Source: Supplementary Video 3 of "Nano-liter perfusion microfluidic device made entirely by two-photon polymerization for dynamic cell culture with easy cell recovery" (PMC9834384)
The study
The authors print a small chip (the 'nest') by two-photon polymerization. Its ten 50 µm channels each feed a removable 'cradle' holding a cell sample. They test fluid delivery and cell culture in it.

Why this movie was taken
It is a biological test of the device with preimplantation embryos from CBA x C57Bl/6 F1 mice, loaded as morulae or early blastocysts, one per cradle. Flow of medium is discontinuous (about 600 nL/min per channel when on), at 37 °C. It is a stereomicroscope time lapse with no fluorescent marker; the yellow is not a reporter. A single view shows three docked cradles, each with its nozzle at left (medium enters here), then the cell chamber, the narrow injection channel and the fin at right. The pale round disc is the loading hole in the nest roof. The methods give one image every 5 min. The clock runs from 00:00 to 45:35, read as hours:minutes (units not printed). The text gives both 24 h and 48 h of imaging. Scale bar 100 µm.

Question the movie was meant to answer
What happens to the form, size and position of embryos kept in the cradles under discontinuous flow?

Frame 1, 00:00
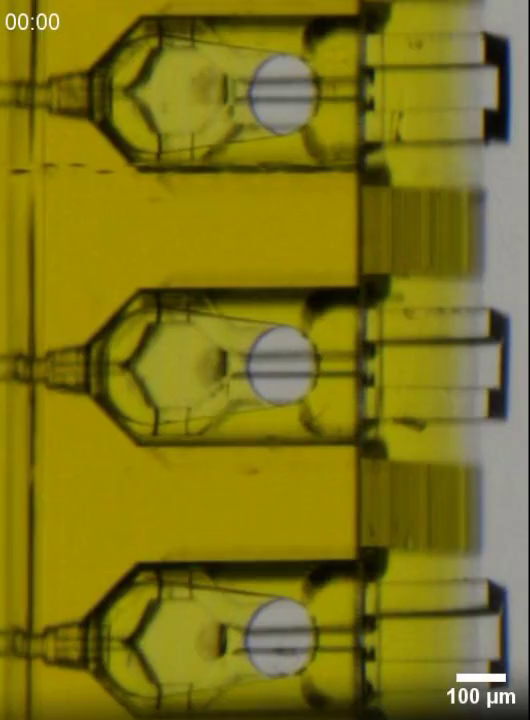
Each cradle holds one preimplantation mouse embryo, at or just before the point where it turns from a solid ball of cells into a fluid-filled blastocyst. From other work, E-cadherin adhesion compacts the morula, and its polarised outer cells become trophectoderm, an epithelium sealed by tight junctions. Na⁺/K⁺-ATPase drives ions inward and water follows, partly through aquaporins, inflating the blastocoel and pressing the inner cell mass to one side. Rising pressure stretches the trophectoderm and thins the zona pellucida; leaks cause temporary collapses, and hatching may follow. All this depends on the embryo's own metabolism, with medium from the nozzle supplying nutrients and diluting waste. The experiment asks whether embryos sustain this programme under intermittent flow, and whether they stay put.

At the start, the embryos are compact: each is a small, dense, rounded mass roughly 65–80 µm across, partly hidden by the chamber wall, with no clear cavity. The upper one has a lumpy texture, as blastomeres of a morula would give. The size fits a morula or early blastocyst whose transparent zona is not resolved, but a small blastocoel could be missed at this magnification. All three rest at the chamber end beside the injection channel, away from the nozzle, probably carried there by flow or left there by loading; one frame cannot separate these.

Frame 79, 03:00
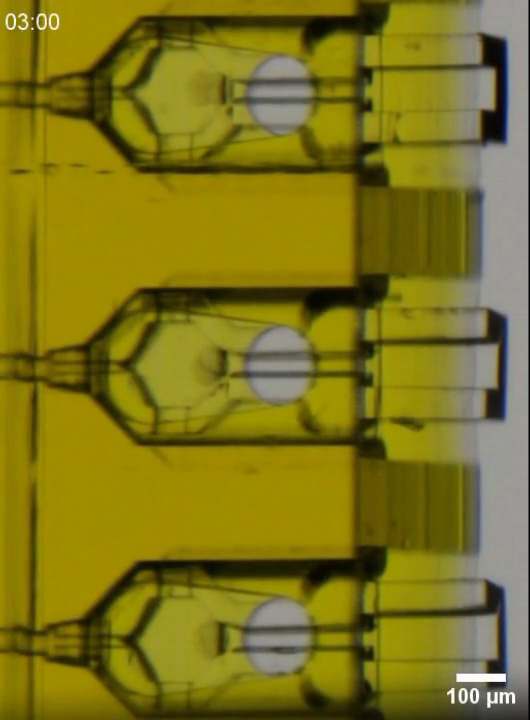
Over these three hours the embryos hold their form, size and place, with no resolvable expansion of a blastocoel. Each remains a compact, dim mass of about the same diameter beside the injection channel. The middle embryo's margin looks slightly more defined by 03:00, but this is too close to the limit of focus and contrast to count as a cavity forming.

A quiet start fits the biology. In other mouse embryos, fluid first gathers in small spaces between cells that merge into one cavity over hours, and early swelling is modest until the trophectoderm seal holds pressure. These embryos may therefore be dividing, sealing junctions and pumping ions without visible growth; recovery from handling or slowed development would look the same. None fragments or visibly shrinks, though that alone does not prove viability. Their steady position shows that any flow delivered so far has not visibly displaced them, but whether they rest freely or are lightly held against the chamber end remains unclear.

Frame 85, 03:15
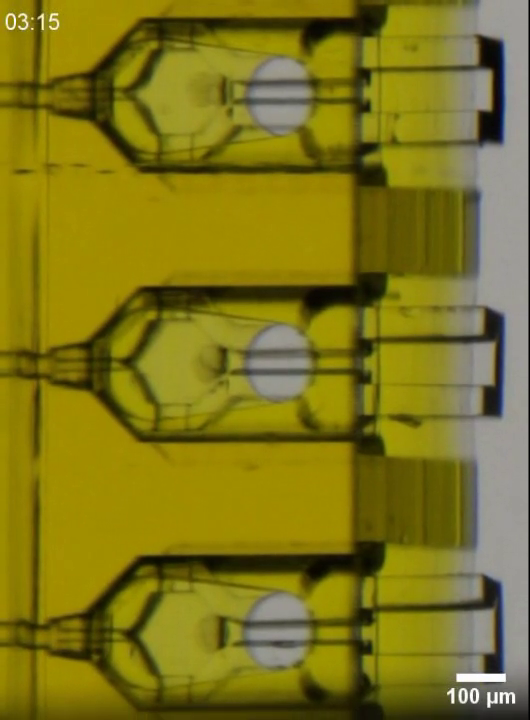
The three embryos stay in their quiet phase. Over these 15 minutes, none shows a resolvable change in form or diameter, and each remains against the injection-channel end of its chamber. The whole view shifts and rescales by about one percent, cradles included, so the small displacement is of the device or optics and not of embryos carried by flow.

This stability is expected over such a short time. In other mouse embryos, cleavage cycles at this stage last roughly half a day, and blastocoel filling takes hours. Ion pumping and junction sealing could therefore continue here without visible swelling. A collapse, by contrast, can shrink a blastocyst within minutes, and none is seen. That fits embryos that have not yet built up much cavity pressure, but an expanded cavity simply holding steady would also not collapse, so the stage remains unsettled. The middle embryo's slightly clearer margin has not developed into a distinct cavity.

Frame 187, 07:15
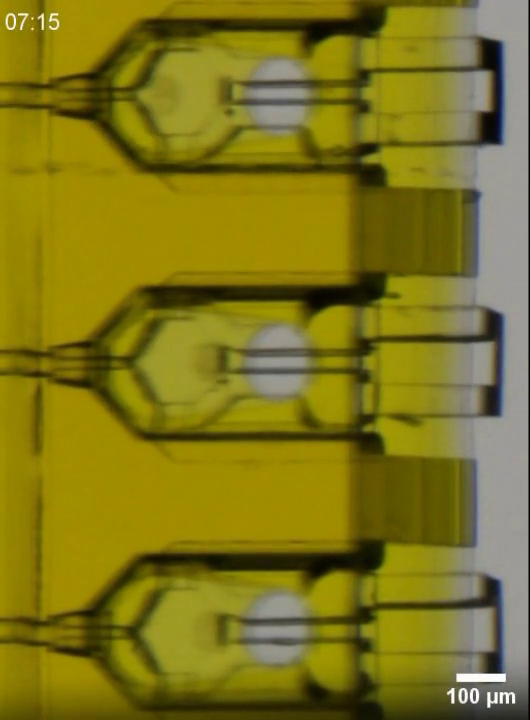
The embryos are passive passengers in the medium, and this interval shows that they lie free in their chambers. All three rest beside the injection channel until about 06:25. By 06:35 each sits roughly one embryo diameter nearer the nozzle, and by 06:50 all three are back at the channel end together. The middle and lower embryos then stay, while the upper one leaves again and by 07:15 lies near the nozzle alone. The cradles do not make these excursions, and a zona-enclosed mouse embryo has no means of crawling or swimming. Fluid motion is therefore the likely cause, settling the earlier doubt about whether they were held. In the authors' companion recording of this device with flow labelled (Supplementary Video 4), blastocysts sit at the channel end while flow is on, drift toward the nozzle within a few seconds of it stopping, and return about a second after it restarts. A pause in flow is thus the best explanation for the shared trip, although no pump state is shown here.

The embryos stay round and dense through the movement, which causes no visible damage. No blastocoel expansion is resolvable, although softer focus by 07:15 would hide a small cavity.

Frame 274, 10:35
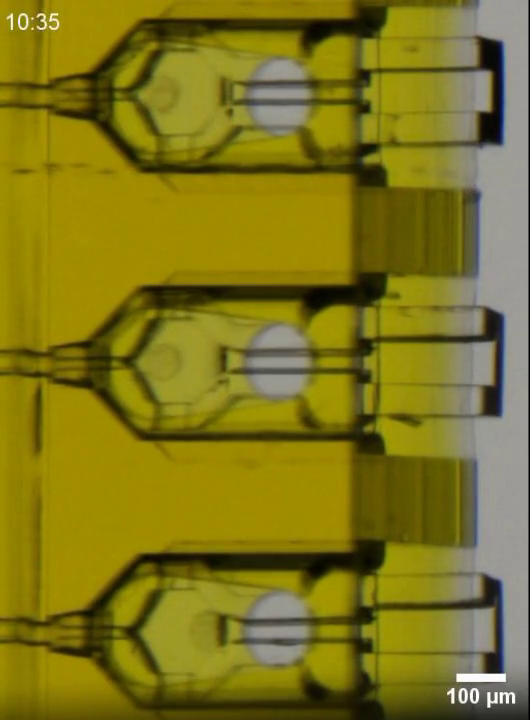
The embryos are still loose passengers, now carried independently of one another. The upper one stays nearer the nozzle through about 08:25, moves to the channel end by 08:35, and is back near the nozzle from 09:15. The middle one leaves the channel end by about 08:45 and settles near the nozzle, while the lower one barely leaves the channel end. Opposite shifts in neighbouring chambers argue against a shared tilt and favour local flow in each cradle, probably from start–stop pulses or channels resisting flow unequally.

The first hint of cavitation may also appear here. Away from the chamber wall, the middle embryo measures about 73–79 µm, not clearly larger than at the start, but the upper and middle ones now show a paler zone bordered by a darker crescent. This is what an early blastocoel beside the remaining cell mass would look like. Focus sharpens over the same period, so a compact embryo seen from a new angle remains possible. The embryos stay rounded and intact despite being moved.

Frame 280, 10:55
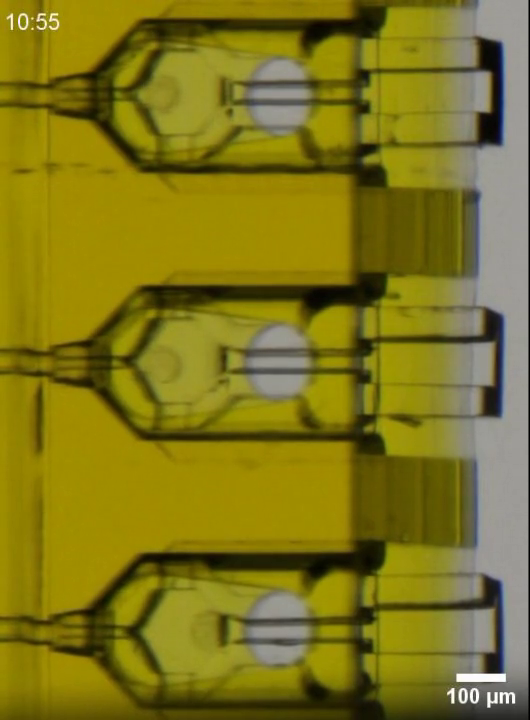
The upper and middle embryos make a quick round trip that looks like the imprint of one medium pulse. Both rest near the nozzle at 10:35, sit about one diameter downstream beside the injection channel at 10:40, and are back near the nozzle by 10:45, where they are at 10:55. This outward move follows the nominal inflow and happens in both chambers at once, so a shared pump pulse is probable. The lower embryo stays at the channel end, where a forward push could not carry it further. What differs between cradles may therefore be the return, perhaps backflow as pressure relaxes or the embryo rolling back. With one image every 5 min, most such trips could be missed, so some of the earlier opposite shifts may be differences in timing.

The embryos stay round and unchanged in size through this handling. Twenty minutes is too short for slow blastocoel filling to show, and no collapse is seen. The rim and denser mass remain ambiguous.

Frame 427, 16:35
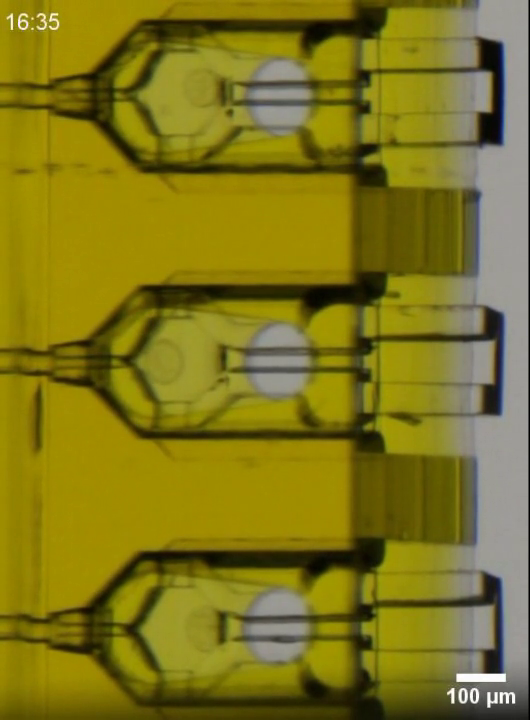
The embryos are now probably gathering blastocoel fluid, because they grow and clear together. The middle one, measured near the nozzle away from the wall, widens from about 79 µm at 10:10 to about 86 µm at 13:00 and 92 µm at 16:35. Its dense interior pales over the same hours, leaving a clean round rim. The upper one reaches about 90 µm and shows the same change. Early cavitation would do both: Na⁺/K⁺-ATPase in the trophectoderm draws water in behind tight junctions, and in other mouse embryos this fluid first collects in small pockets that merge into one cavity (PMC6912163). An embryo rolled to a new angle could sharpen the rim, but would not explain steady widening.

The embryos remain loose. The upper and middle ones reach the channel end together at 11:25, but the upper swings back within minutes and returns only at 11:55, while the middle stays; both are near the nozzle again by about 12:10. The middle makes another brief trip at 13:35, and from 15:05 the upper one rests at the channel end. Shared starts with separate returns suggest a common flow acting differently in each cradle. The lower embryo stays at the channel end throughout. No collapse or fragmentation is visible.

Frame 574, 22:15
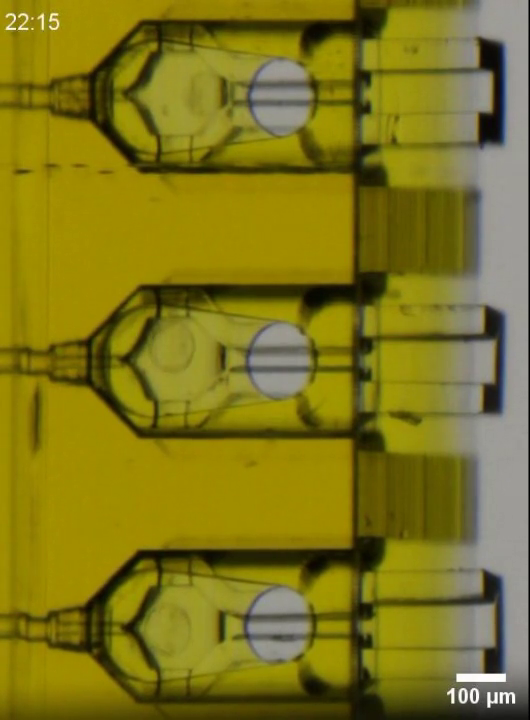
The middle and lower embryos now look like early blastocysts filling with fluid. Near the nozzle the middle one grows steadily from about 92 µm at 16:35 to 97 µm at 18:35, 102 µm at 20:50 and about 103–105 µm by 22:15, with a thin round outline around an increasingly pale interior. Sustained ion pumping behind sealed trophectoderm junctions would clear and swell it like this. The gradual climb at one place in the chamber makes a change of view an unlikely cause. The lower embryo is already about 103 µm when it comes into clear view at 18:35, and then changes little until about 21:00. The upper one stays partly hidden against the channel end and is too poorly seen to stage.

The embryos are still carried by the medium. Between 16:40 and 18:15 the middle one makes several one-image trips away from the nozzle, the upper one settles at the channel end from 17:45, and the lower one leaves that end at 18:00–18:05, briefly returns, and reaches the nozzle side by 18:20. All three then rest until about 21:35, after which the middle and lower ones swing to and fro again before 22:15. No collapse or hatching is visible.

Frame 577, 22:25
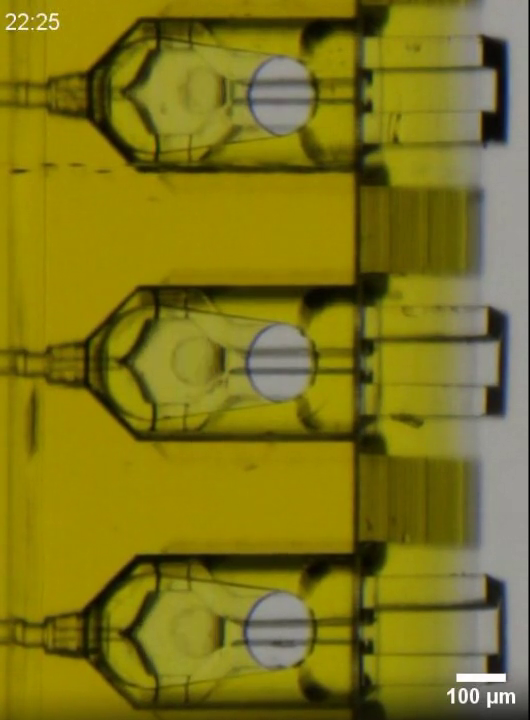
A fresh pulse of medium has probably swept the middle and lower embryos downstream together. Both keep their places at 22:20, then by 22:25 the middle one lies about 50 µm and the lower one about 65 µm closer to the injection channel. The middle one also moves from off to one side onto the channel's axis, as expected of a free body drawn toward an outlet. The upper embryo was already at that end and barely moves. In the companion recording (Supplementary Video 4), the channel end is where blastocysts sit while flow is on. The slight rescaling of the whole view is too small to explain shifts measured against the cradles.

The embryos' form survives the move: the middle and lower ones stay round and a little over 100 µm across, with no collapse or hatching. The upper embryo now shows a rounded outline roughly 105 µm wide, with denser material toward its nozzle side and a paler remainder, where I could not stage it before. Ten minutes is too short for that much filling, so a turn of the embryo more likely revealed a cavity already present.

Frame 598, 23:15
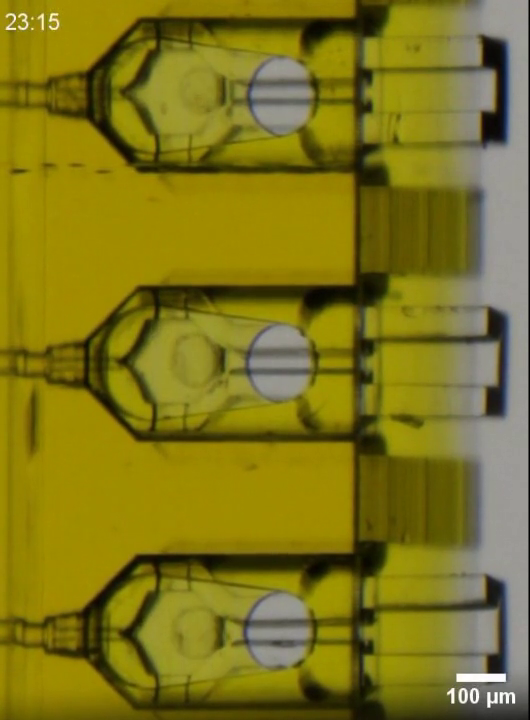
The middle and lower embryos make another round trip on the fluid, and the middle one then bounces once more. Both hold still to 22:35; by 22:40 they have swung back toward the nozzle and toward opposite side walls, where they stay until 23:00. At 23:05 both are at the channel end together. By 23:10 the middle one alone has swung out again, and by 23:15 it is back. Departure and return in step suggest a shared cause, probably medium flow pausing and restarting, while the extra excursion shows that each cradle also answers in its own way. The upper embryo keeps its place at the channel end throughout.

The two mobile embryos also look more clearly like blastocysts. By 23:15 each is a round body about 110–120 µm across with a largely pale interior and denser material against its nozzle-facing side: a crescent in the middle embryo, a smaller dark patch in the lower one. A blastocoel beside an inner cell mass would look like this, although single cells are not resolved. Some of the apparent gain in size since 22:25 may come from their changed position. None has visibly collapsed, hatched or fragmented.

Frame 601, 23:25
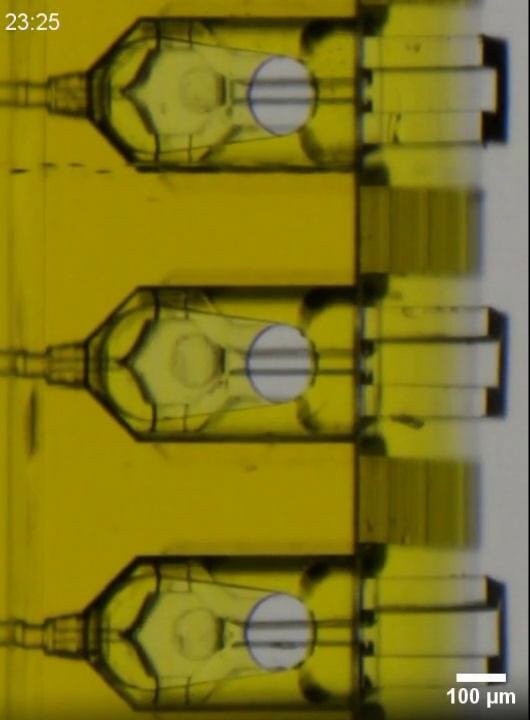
The embryos are at rest: over these ten minutes all three stay beside the injection channel, and none changes form or diameter measurably. The middle and lower ones, which had just returned there, keep their places at 23:20 and 23:25. In the companion recording (Supplementary Video 4), flow holds blastocysts at this end, so forward flow through this interval is plausible. Images five minutes apart could still miss a brief excursion.

The middle embryo keeps its dense crescent and the lower one its dark patch, each against the nozzle-facing side of an otherwise pale body about 115–120 µm across. They persist without any movement of the embryos, so they are not a passing blur from the recent trip. This fits an inner cell mass to one side of a blastocoel, and that size fits an embryo that has been pumping fluid for hours. The cells themselves are not resolved, and ten minutes is too short to show further filling.

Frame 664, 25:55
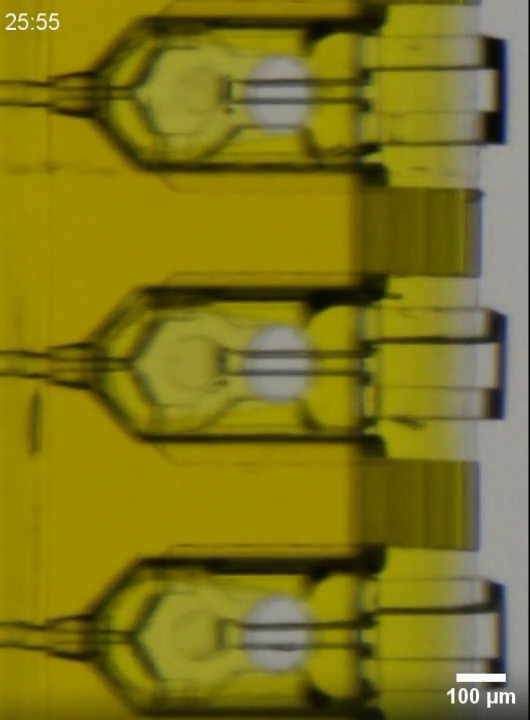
The embryos remain parked while probably continuing to fill. Through these two and a half hours all three sit beside the injection channel, without the round trips seen before 23:15. Medium that pushes toward that end would leave them in place, so this rest does not show that flow had stopped, and brief trips between images could be missed.

No embryo shows a collapse, fragmentation or hatching. The middle and lower ones keep a smooth, round outline close to 120 µm across, at or near the size of an expanded blastocyst. The upper one lags: about 105 µm at 24:45, it reads nearer 114 µm by 25:55, as continued trophectoderm pumping would produce. The focal plane drifts away from the loading hole over the same period, softening and slightly broadening all three outlines, so the later readings are less certain. The middle embryo's dense crescent fades into an even, pale disc; loss of focus, or the crescent turning out of view, could both explain that.

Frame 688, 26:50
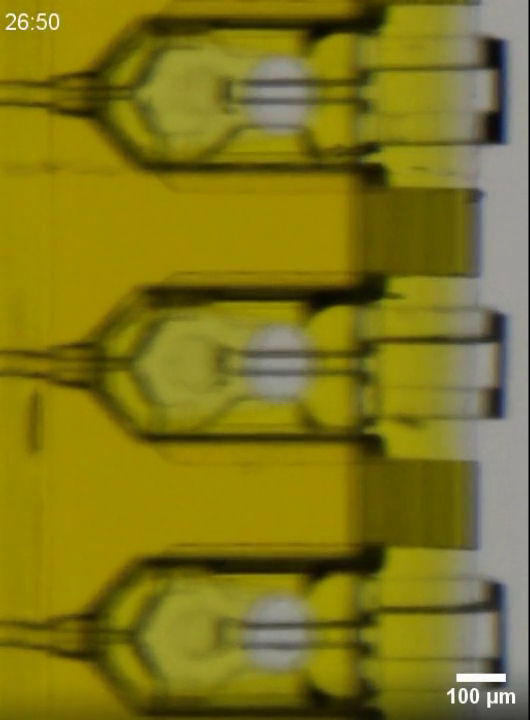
The embryos stay at rest through this hour: all three remain beside the injection channel, with no round trip, collapse, breakup or hatching that can be resolved. Their outlines fade gradually and together, and the loading holes and cradle edges blur with them, so this is further loss of focus and not embryos thinning, clearing or lysing. The lower embryo's contour is still faintly traceable at 26:50, but the upper and middle ones can no longer be measured reliably.

What can be followed is therefore position and approximate form, not growth. Trophectoderm pumping could be enlarging or merely maintaining each blastocoel without either showing through this blur. The rest near the channel has now lasted more than three hours. Embryos held there by gentle forward flow would do this, as they do in the companion recording while flow is on (Supplementary Video 4), but embryos simply left undisturbed would look the same.

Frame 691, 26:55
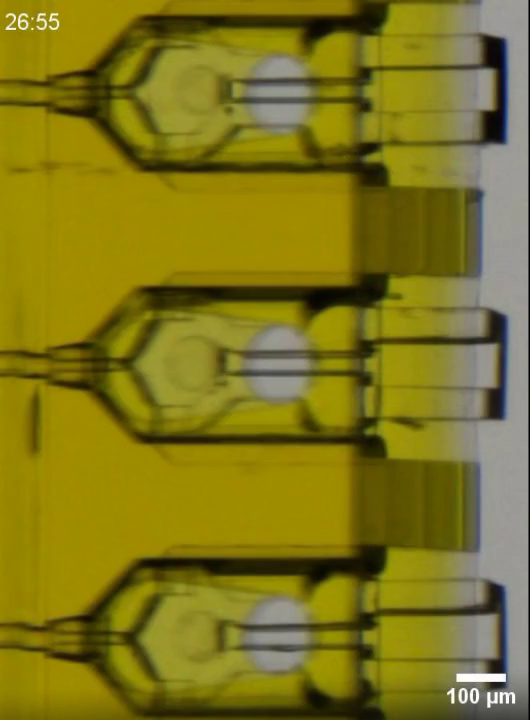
The embryos have come through the blurred hours intact, and the earlier fading was indeed loss of focus. Within one five-minute step the cradle edges and all three embryos sharpen together, so the returning outlines are a better view and not sudden growth. Each embryo is again a round, largely pale body beside the injection channel, with no resolvable collapse, fragmentation or hatching.

The middle and lower embryos read about 120–130 µm across in this still soft view and the upper one about 114 µm, at least as large as around 23:25. In other mouse embryos, sustained trophectoderm pumping stretches the blastocyst and thins its zona to this sort of size, so these embryos have probably maintained or extended their cavities through the four hours at rest. The soft focus widens the outlines, so the small differences are not reliable. The lower one has darker patches at its rim, which could be inner-cell-mass cells beside the blastocoel, although single cells are not resolved.

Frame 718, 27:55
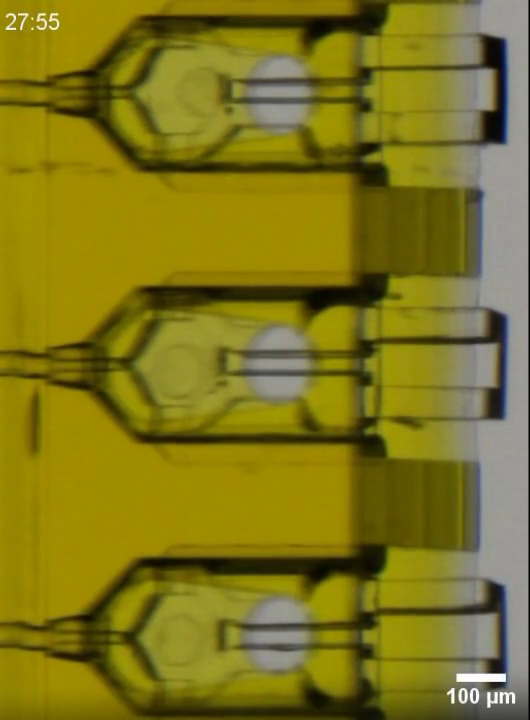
The middle and lower embryos have come off the channel end again, ending a rest of almost four hours and showing that they are still free and had not stuck to the chamber. The middle one moves first, stepping away from the channel within the five minutes after 26:55 and then staying near its new place. The lower one holds until about 27:20, then drifts toward the nozzle through 27:45, so that by 27:55 each lies roughly 30–40 µm from where it was. The upper embryo stays beside the injection channel. Such moves fit weak backflow or settling once forward flow stops, as happens in the companion recording (Supplementary Video 4), and the staggered timing again points to conditions in each cradle. No pump record is shown here.

The embryos tolerate the move. Each remains round and about 113–120 µm across, without resolvable collapse or hatching. The middle and lower ones are almost as pale inside as the medium around them, as a fluid-filled blastocoel would be. An hour is too short to add reliable evidence of further swelling.

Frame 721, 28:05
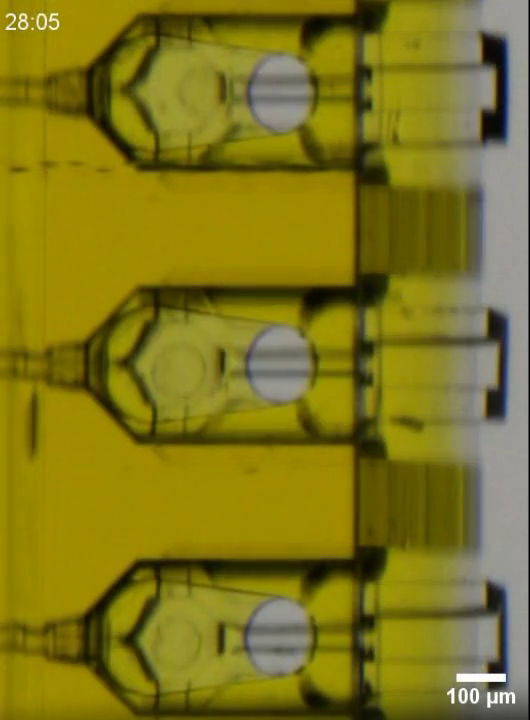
The embryos have nearly stopped moving: over these ten minutes the upper and middle ones hold their places and the lower one shifts only slightly, so whatever drew two of them toward the nozzle has ceased or become weak. None collapses, fragments or hatches.

The middle and lower embryos now read clearly as expanded blastocysts. A focal shift by 28:00 brings the loading-hole edges into focus and shows each as a single broad rim, about 113–120 µm across at its outer edge, around an interior as pale as the surrounding medium. Stretched trophectoderm lying against its zona would give one such rim, and a blastocoel occupying most of the embryo would give the pale centre. If an embryo had shrunk away from its zona, a separate inner body should stand inside a second ring, and none can be separated here, although a narrow gap could be missed. The lower embryo carries some denser material along its nozzle-facing edge, where an inner cell mass could lie. The upper one is still seen too poorly for the same judgement.

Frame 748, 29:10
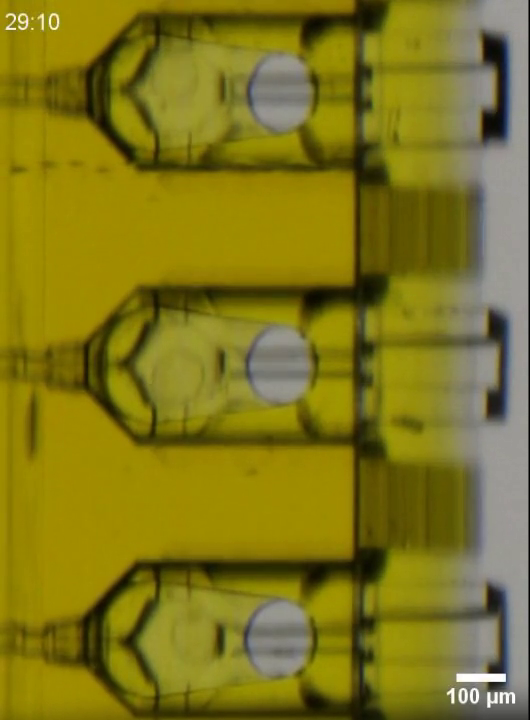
The upper embryo has come off the channel end for the first time in about eleven hours, showing that it too is still free. It stays there through about 29:00, then by 29:05–29:10 lies roughly 45 µm nearer the nozzle and slightly toward a side wall. The lower embryo had moved the other way earlier: between 28:20 and 28:25 it returned to the channel end, where it still rests. The middle one shifts only slightly toward a side wall. Opposite moves at different times again point to local flow in each cradle, not shared tilt.

This continued freedom fits embryos still inside their zona: in other mouse embryos, the exposed trophectoderm becomes sticky after hatching, whereas the zona prevents attachment. None visibly hatches, collapses or fragments here. The lower embryo now shows a compact dark patch on its rim, from 28:20 onward. It keeps its identity as the embryo moves, so it belongs to the embryo; it could be part of the inner cell mass. Focus softens by 29:10, so further blastocoel growth cannot be judged.

